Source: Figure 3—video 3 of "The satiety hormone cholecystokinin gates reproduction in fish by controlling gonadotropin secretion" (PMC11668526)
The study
The authors ask which brain peptides control the two gonadotropin-producing cell types of the fish pituitary, LH cells and FSH cells, using receptor mutants, calcium imaging and hormone measurements.

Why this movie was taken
It is one of the ex vivo tests of the peptide GnRH. The head of an adult transgenic zebrafish was dissected to expose the pituitary from below, with the brain-pituitary connection intact, and kept in flowing artificial cerebrospinal fluid. Both cell types express the red calcium sensor RCaMP2 (brighter when calcium rises); FSH cells also express GFP. A GnRH analogue was applied as a pulse; the methods say during the first 30 s of the session, but no mark in the frames shows when. Left panel: reference overlay, LH cells magenta, FSH cells green. Right panel: apparently the RCaMP2 signal in false colour (dark blue low, yellow high). Confocal, 4 Hz according to the caption; printed clock 00:01 to 08:21 min:sec. The scale bar is printed '10 mm', presumably meaning 10 µm.

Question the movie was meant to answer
Does calcium change in LH cells, FSH cells, both or neither when GnRH is applied, and when and how coordinated is any change?

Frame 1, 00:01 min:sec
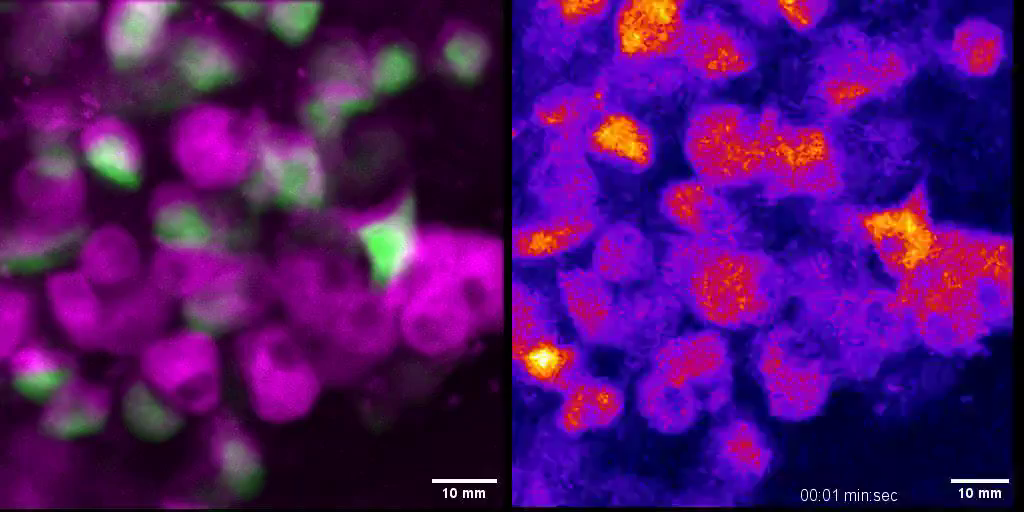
The pituitary's two gonadotropin-producing cell types sit side by side here: rounded LH cells packed against one another, with dark nuclei in several, and smaller GFP-marked FSH cells, mostly scattered among and around them. One FSH cell abutting an LH cluster tapers into a short process. Mammals often make both hormones in one gonadotrope, but fish largely divide them between two cell types, so the brain could control each separately. In teleosts, hypothalamic axons enter the gland directly. GnRH receptors typically act through Gq and IP3 to release stored calcium, often joined by entry through voltage-gated channels, and the calcium rise drives hormone granule exocytosis. Other work in fish describes LH cells as coupled by gap junctions, which could help them respond together. The GnRH analogue therefore tests which type raises calcium, and whether its cells do so in unison.

At 1 s the tissue looks close to rest, with no network-wide calcium elevation. LH cells show low to moderate RCaMP2 signal, while several FSH cells, including the tapered one, are brighter. That may reflect spontaneous activity, but sensor expression also sets raw brightness, so one frame cannot separate them. Whether the peptide has reached the cells is unknown; changes within each cell will be the evidence.

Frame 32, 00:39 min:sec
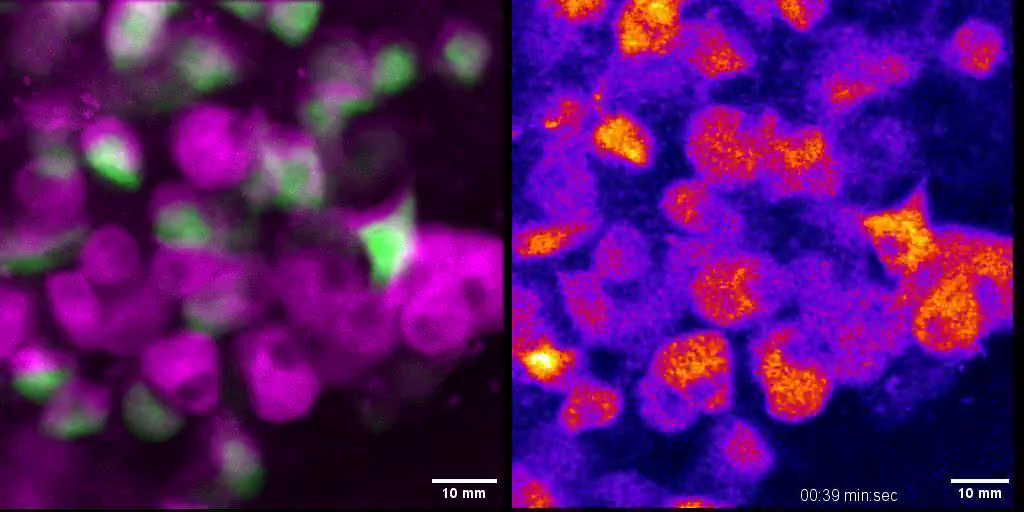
LH cells are starting to raise calcium, while FSH cells stay flat. Two small areas without clear GFP, cut by the border of the field, begin to brighten at about 25 s. Three GFP-negative LH cells follow, two near each other and one in the cluster beside the tapered FSH cell: RCaMP2 begins to rise through their cytoplasm at 36 to 37 s and is clearly up by 39 s, still well short of a full response. A thin, dim LH area next to one of them has crept up slightly since about 32 s. The change fits Gq-driven store release, probably with entry through voltage-gated channels, but the sensor cannot separate these sources.

The timing fits GnRH delivered during the first 30 s, though spontaneous activity is not excluded. Other LH cells, including the large rounded one deeper in the group, have not clearly risen, so the response is not yet shared. The responders lie toward one side of the group, by the tissue edge, so the peptide may be reaching them first, or they may be more sensitive.

The FSH cells' steady brightness makes spontaneous activity a less likely explanation for it than high baseline calcium or sensor expression.

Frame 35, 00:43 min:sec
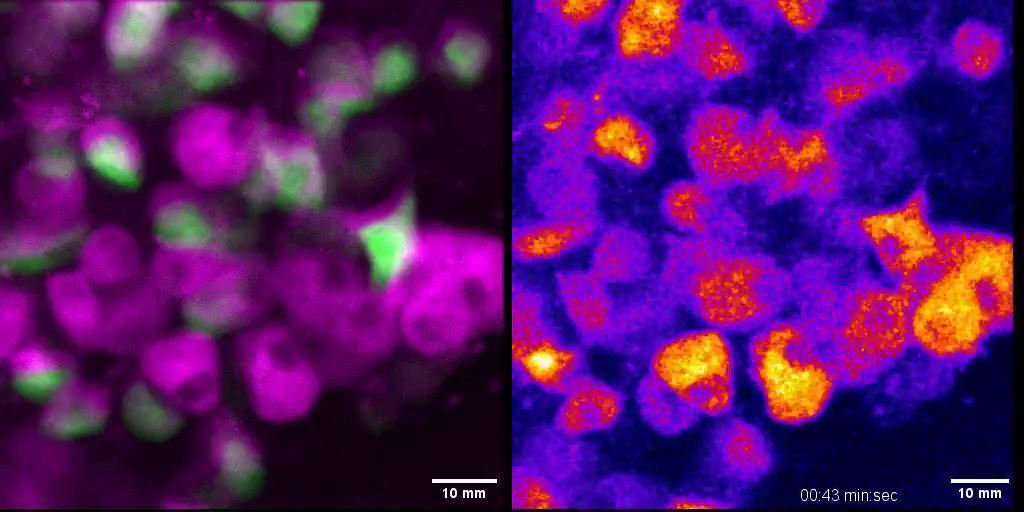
The LH response is growing and recruiting neighbours while the FSH cells stay flat. In the three LH cells that rose first, RCaMP2 keeps climbing from 39 to 43 s without falling back. A ramp lasting several seconds looks less like a single brief action potential and more like continuing store release, calcium entry or both.

A dimmer LH cell lying between two of these responders starts to rise at about 41 s and is clearly up by 43 s, and the adjoining LH tissue in the cluster beside the tapered FSH cell brightens too. Gap-junction coupling could produce this neighbour-to-neighbour recruitment, but so could the peptide arriving later or cells differing in sensitivity.

The tapered FSH cell touches the rising cluster yet barely changes, so contact with active LH cells is not enough to raise its calcium here. The large rounded LH cell and several others away from the tissue edge also remain low, so the response is still partial.

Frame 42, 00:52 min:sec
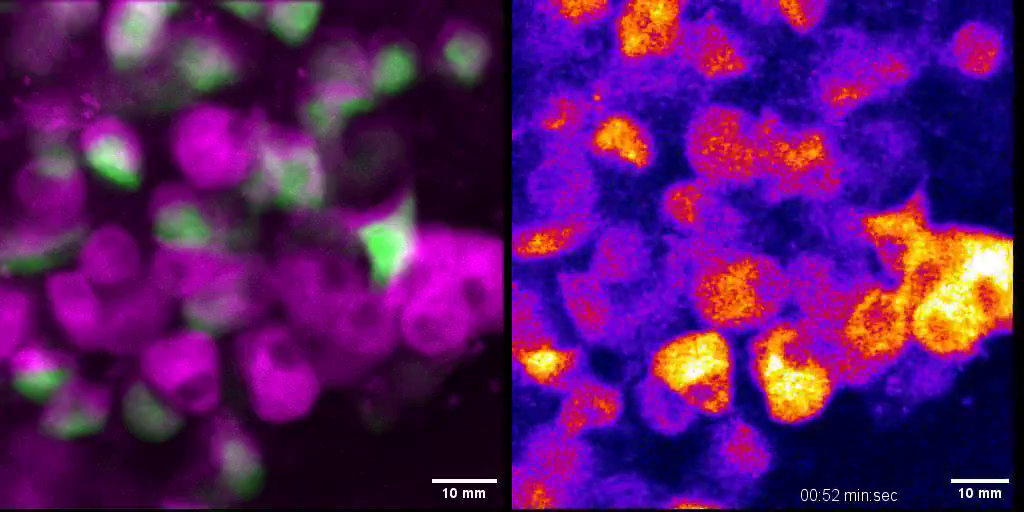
The LH response is deepening and still recruiting at the tissue edge, while LH cells deeper in the gland stay low. In the part of the cluster farther from the tapered FSH cell, RCaMP2 climbs until some of it nears the top of the display by 52 s, so further rises there may be hidden. The two other early responders gain more modestly, mostly by 46 to 49 s, then hold high. Sustained elevation without a return to baseline favours prolonged store release, calcium entry or both.

The dimmer LH cell between the responders ramps gradually, its cytoplasm brightening around a darker nucleus. Another LH cell, wedged between the first-rising part of the cluster and the tapered FSH cell, now joins from about 46 s, its cytoplasm brightening around a still dark nucleus. It trails the cells packed against it by about ten seconds, so even touching LH cells enter one by one. This local spread suits gap-junction coupling, which in tilapia is needed for most of the LH release, but not FSH release, that GnRH evokes (PMC4815020); staggered peptide arrival also fits.

Clearly GFP-marked FSH cells remain flat. A central cell overlapping weak GFP is up by about 40%, but whether LH tissue above or below it supplies the signal is uncertain.

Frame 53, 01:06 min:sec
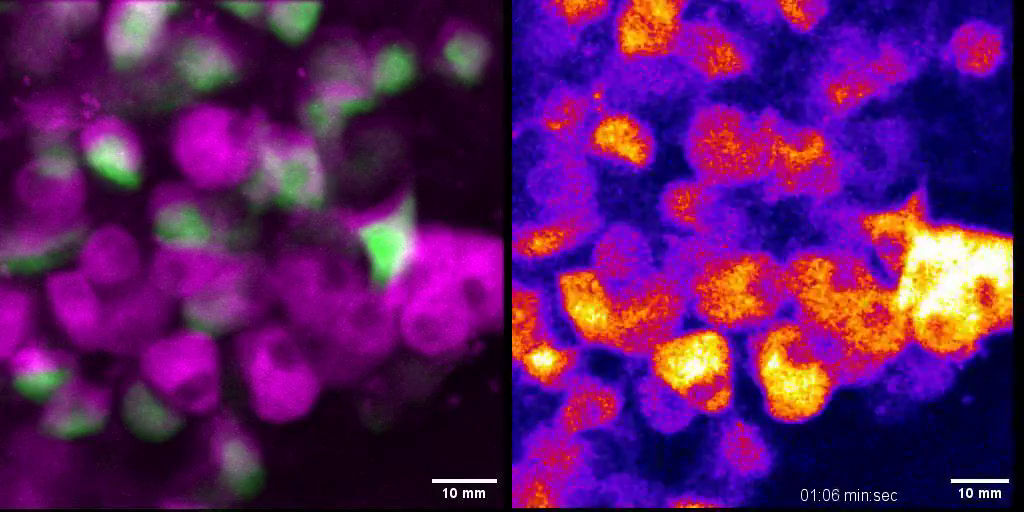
The calcium response is now passing through much more of the LH population, in steps, while the clearly GFP-marked FSH cells do not follow. The cluster cell that adjoins the tapered FSH cell completes its rise by about 60 s, bringing most of the cluster to the top of the display. LH tissue between this cluster and the central cell follows, climbing mostly from about 54 to 63 s. On the far side of the group, an LH cell and its curved neighbour begin rising at about 60 s and are strongly up by 63 to 66 s, with another at the edge of the field up by 66 s.

The side of the tapered FSH cell pressed against the cluster brightens by about a third, in step with the LH cell beside it, but its free side and process stay level. Overlapping LH signal explains this better than a response of the FSH cell itself.

Delays of seconds seem long for direct electrical spread alone; slower messenger passage through gap junctions, staggered peptide arrival or differing sensitivity could each explain them. The small round LH cell touching the newest responders stays low, as does the large rounded one, so neighbour contact alone does not ensure prompt recruitment. Early responders remain high, so late recruits add to a sustained response that increasingly overlaps in time.

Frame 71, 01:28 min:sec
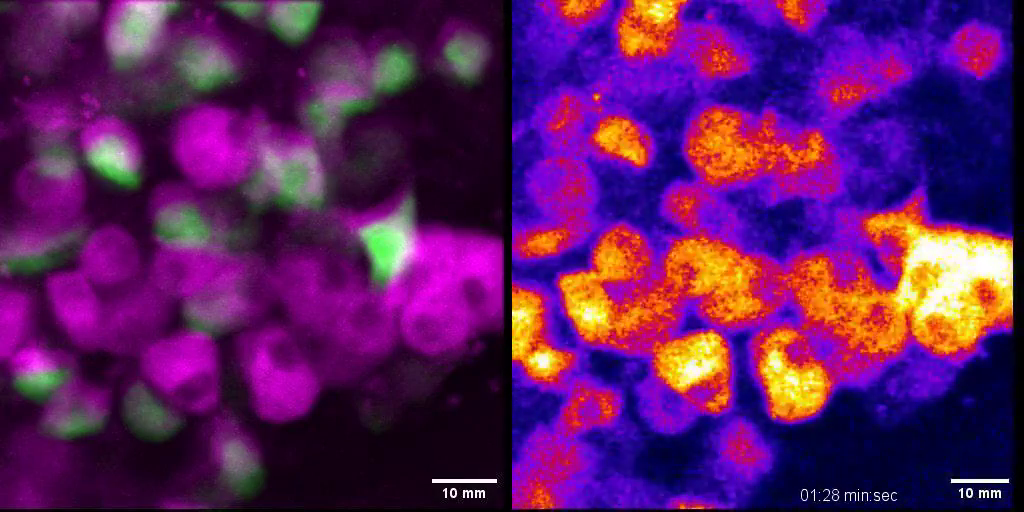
The last holdout LH cells are now joining, carrying the calcium rise deeper into the gland, while clearly GFP-marked FSH cells stay flat. LH tissue beside the central cell climbs mostly between 69 and 73 s. The small round LH cell then ramps gradually from about 73 s to 88 s, so its earlier silence beside active neighbours was a delay rather than a failure to respond. The large rounded LH cell stays low until 84 s, then brightens sharply by 88 s, and another deep LH cell begins a faint rise.

The large cell touches no strongly responding LH cell in this plane. Its late entry therefore favours delayed peptide penetration or lower sensitivity, though coupling through out-of-plane contacts remains possible. Earlier responders stay elevated, with only slight dimming within the brightest cluster, so staggered onsets are building a shared plateau. Nearby FSH cells still do not follow, arguing that recruitment is selective for LH cells.

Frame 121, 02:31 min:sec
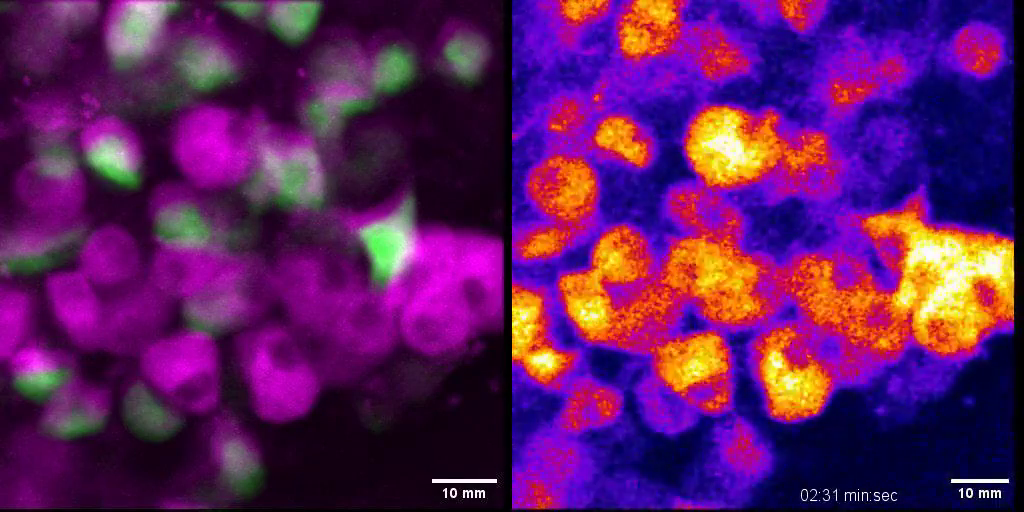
The LH population has moved from recruitment into a shared calcium plateau, while most clearly GFP-marked FSH cells still do not rise. The last two deep LH cells complete their entry: between 88 and 98 s the large rounded one climbs close to the top of the display, and the faint riser, which lies well away from it, reaches a moderate level. They are half-risen about 50 s after the first tissue-edge cells. Taking the scale bar as 10 µm, recruitment advanced at roughly 0.7 µm/s, far slower than electrical spread. Early and late responders are now high together, so their coordination lies in the overlapping plateau rather than in synchronous onsets.

If the pulse ended by 30 s, calcium has outlasted it by about two minutes. Stored calcium alone seems unlikely to support this; in mammalian gonadotropes, voltage-gated entry maintains the GnRH plateau (PMC3786263). Lingering peptide or slow unbinding from receptors may help. Such a plateau could sustain LH exocytosis, though secretion is not seen here.

One strongly GFP-marked area at the field border does brighten, by about a third, at 88 to 92 s, but largely falls back by 114 s. Its brief course differs from the LH plateau; it may be one FSH cell's own transient or a GnRH response. A dim, weakly GFP-marked area beside a central FSH cell rises by about 60% between 130 and 148 s, again alone.

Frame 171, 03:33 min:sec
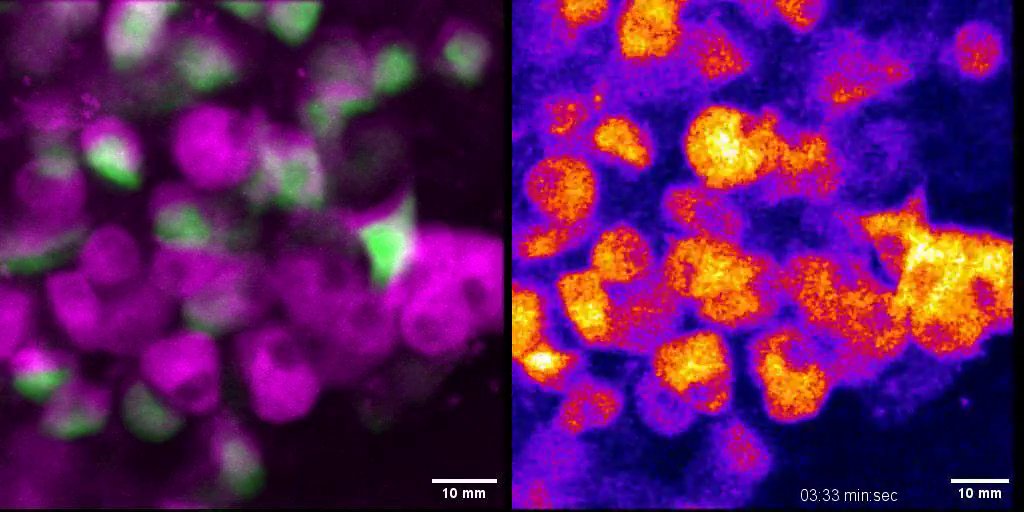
The LH cells are easing off their shared calcium plateau, slowly and unevenly, with no new wave of recruitment. From 151 to 213 s, RCaMP2 sags in the cluster beside the tapered FSH cell, in the early responder nearest it at the tissue edge, and in the curved LH cell; these last two have lost about a third of their rise. The large rounded late responder loses only a little, and the central LH cells stay high.

Calcium removal by pumps is probably beginning to outpace release and entry as peptide washes away or receptor signalling weakens. Cell-to-cell differences suggest that each cell sets its own recovery rate. Most GFP-marked FSH cells, including the free side of the tapered one, hold within a few percent of their starting brightness, so bleaching explains little of the fall.

One GFP-marked cell close to the large rounded LH cell brightens by about 15% between 170 and 190 s, then eases. The weakly GFP-marked area beside the central FSH cell holds its own rise until about 190 s before starting to fade. These small, separate changes could be independent FSH activity or overlapping tissue; they do not form a wave.

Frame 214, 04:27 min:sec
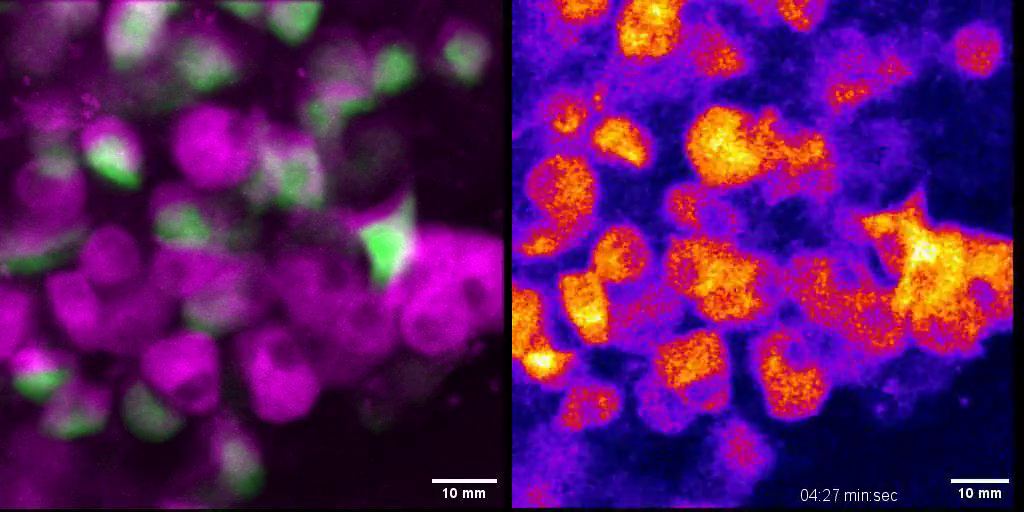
The LH cells are sliding further down from their plateau, gradually and each at its own pace, with no second surge. Between 213 and 267 s, RCaMP2 falls in the two early responders at the tissue edge, in the LH tissue leading to the cluster beside the tapered FSH cell, and in the cluster itself. The central LH cells, which had held high, now ease too. The large rounded cell, among the last to join, keeps most of its signal until about 250 s and then dims modestly, so its later decline may partly reflect its later start.

Pumps are probably clearing calcium only slightly faster than release and entry supply it. LH cells still look above their starting level, so signalling has probably not ended.

Meanwhile, a small, weakly GFP-marked cell beside the deep LH cell that joined last nearly doubles its signal between 215 and 237 s, then loses about half of the gain by 267 s. A strongly GFP-marked cell at the field border also climbs, to about 30% above its start near 230 s, and eases slowly. These look like single-cell FSH activity, although the weak GFP leaves the first one's identity uncertain: they come while LH calcium is falling, and a recording from this study without peptide also shows isolated FSH transients. The dim area beside the central FSH cell has faded by about 240 s, and the tapered FSH cell stays steady.

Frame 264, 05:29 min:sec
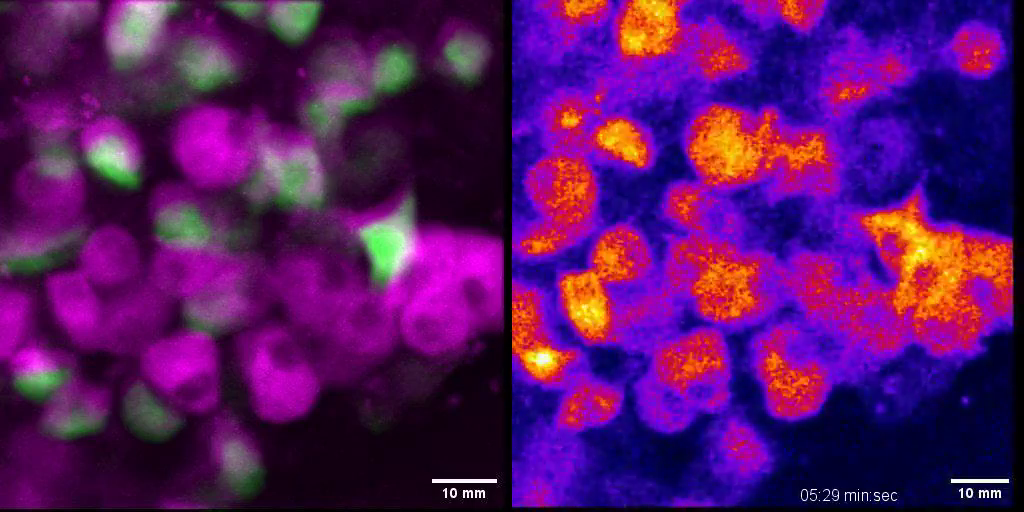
The LH cells continue recovering from the calcium plateau, slowly and out of step, with no second wave. From 267 to 329 s, RCaMP2 falls most clearly in the late-recruited LH cell at the field border and in the cluster beside the tapered FSH cell, including the cell adjoining it; the central LH cells lose nearly half of their remaining rise. The large rounded late responder also dims but stays among the brightest. One LH cell on the far side, next to the curved one, hardly changes, although its curved neighbour, recruited at the same time, has already lost most of its response.

Starting late therefore does not fix when a cell recovers; clearance rate, receptor number or remaining calcium entry probably differ between neighbours. Coupling that was strong enough to equalise calcium would make such a contrast unlikely.

The smooth fall shows no population-wide oscillation. Pumps probably outpace a weakening supply of calcium as receptor signalling wanes, making the end of the response more cell-by-cell than its spread.

Most GFP-marked FSH cells change little. The small weakly GFP-marked cell that rose after 215 s stays partly elevated.

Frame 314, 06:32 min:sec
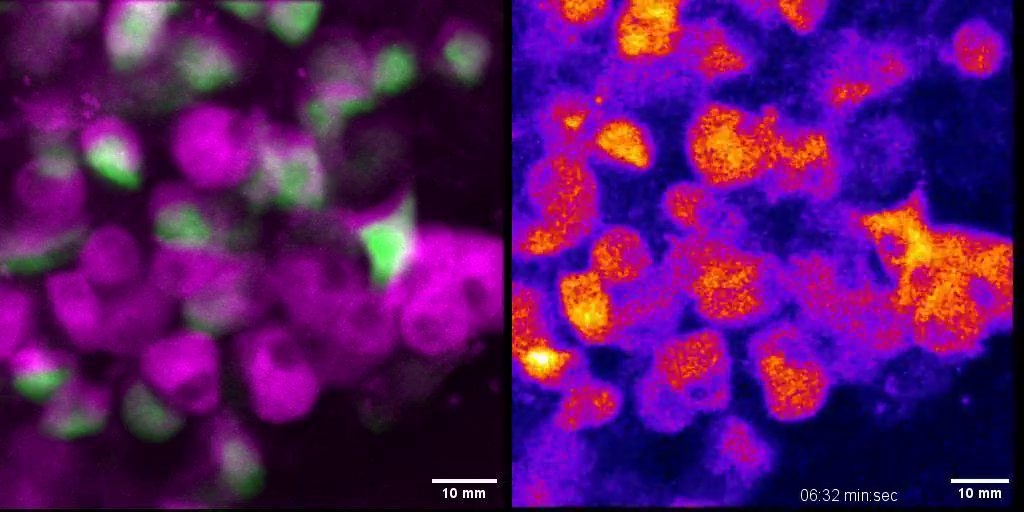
The LH population now splits between cells that have levelled off and cells still recovering, with no renewed recruitment or shared oscillation. From 329 to 392 s, the two early responders at the tissue edge and the part of the cluster that rose first stop falling, at levels still above where they began. RCaMP2 keeps dropping gradually in the central LH cells, in the small round LH cell that joined late, in the deep LH cell that joined last, and in the large rounded one. The far-side LH cell that held its plateau longest has only begun to decline. Early recruits therefore settle first and several late recruits settle later, although neighbours still differ, probably through remaining receptor signalling, calcium entry and pump activity.

The levelling suggests a new balance in which a small calcium supply persists, rather than a full shut-off.

Most GFP-marked FSH cells stay close to their starting brightness, so bleaching and focus drift are too small to account for the continuing LH fall. The small, weakly GFP-marked cell that rose after 215 s is returning to its starting level, on its own schedule.

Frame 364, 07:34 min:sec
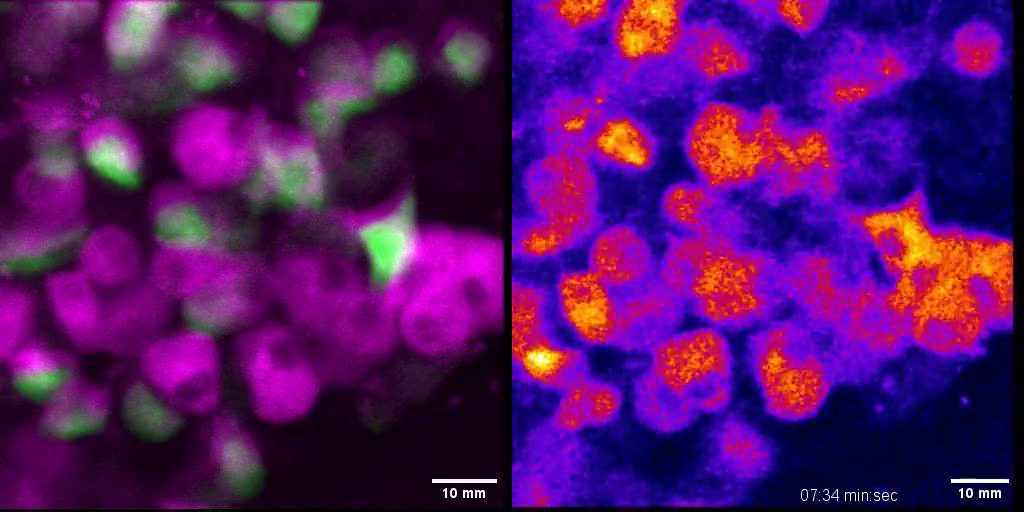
The LH cells' recovery has slowed almost to a standstill in most cells, leaving calcium raised about seven minutes after the presumed pulse. From 392 to 454 s, the early responders and the cluster beside the tapered FSH cell hold level, and the large rounded cell dims only slightly. The clearest remaining falls are in late recruits: the far-side LH cell that held its plateau longest, and the small round cell, with a little more in the deep cell that joined last. The large cell was low until 84 s, so its present brightness still marks a clear elevation.

Calcium supply and removal are probably close to balance in the level cells, with weak entry or continued receptor signalling opposing the pumps. Lingering peptide could keep that signalling going, but this movie cannot show it.

No shared oscillation or second wave appears, and most clearly GFP-marked FSH cells, including the tapered one, stay steady. The LH response therefore ends as an uneven, long tail rather than a coordinated shut-off.

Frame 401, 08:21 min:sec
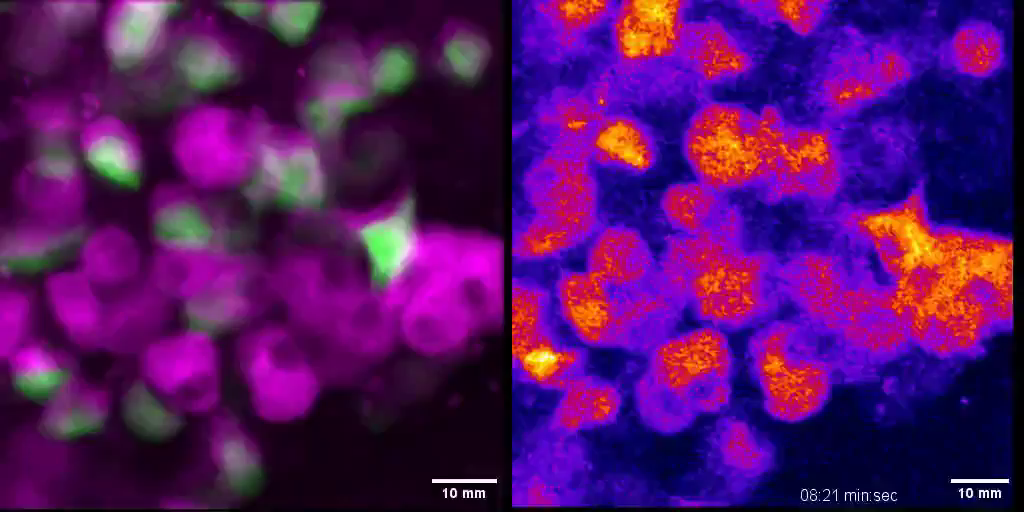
Most LH cells barely change in the last 47 s, so the movie ends with calcium still raised in much of the population. The large rounded LH cell and the cluster beside the tapered FSH cell hold, which supports the idea that calcium supply and removal are nearly balanced. Only the far-side LH cell that kept its plateau longest still falls clearly. In most LH cells roughly a quarter to a third of the peak rise remains. Weak calcium entry or lingering receptor signalling could maintain this, but full recovery, if it comes, lies beyond the recording.

Clearly GFP-marked FSH cells mostly stay steady, and no second wave appears. Across the movie, LH cells responded strongly, with onsets staggered over about a minute before merging into a shared plateau; a few GFP-marked cells showed small or brief rises at scattered times, never as a group. This fits GnRH acting mainly on LH cells, and in adult female zebrafish the only GnRH receptor transcript found in the pituitary was confined to LH cells (PMC11565244). FSH quiet is not universal, though: in another GnRH recording from this study many GFP-marked cells brighten together with LH cells. This movie alone cannot say why they did not here.

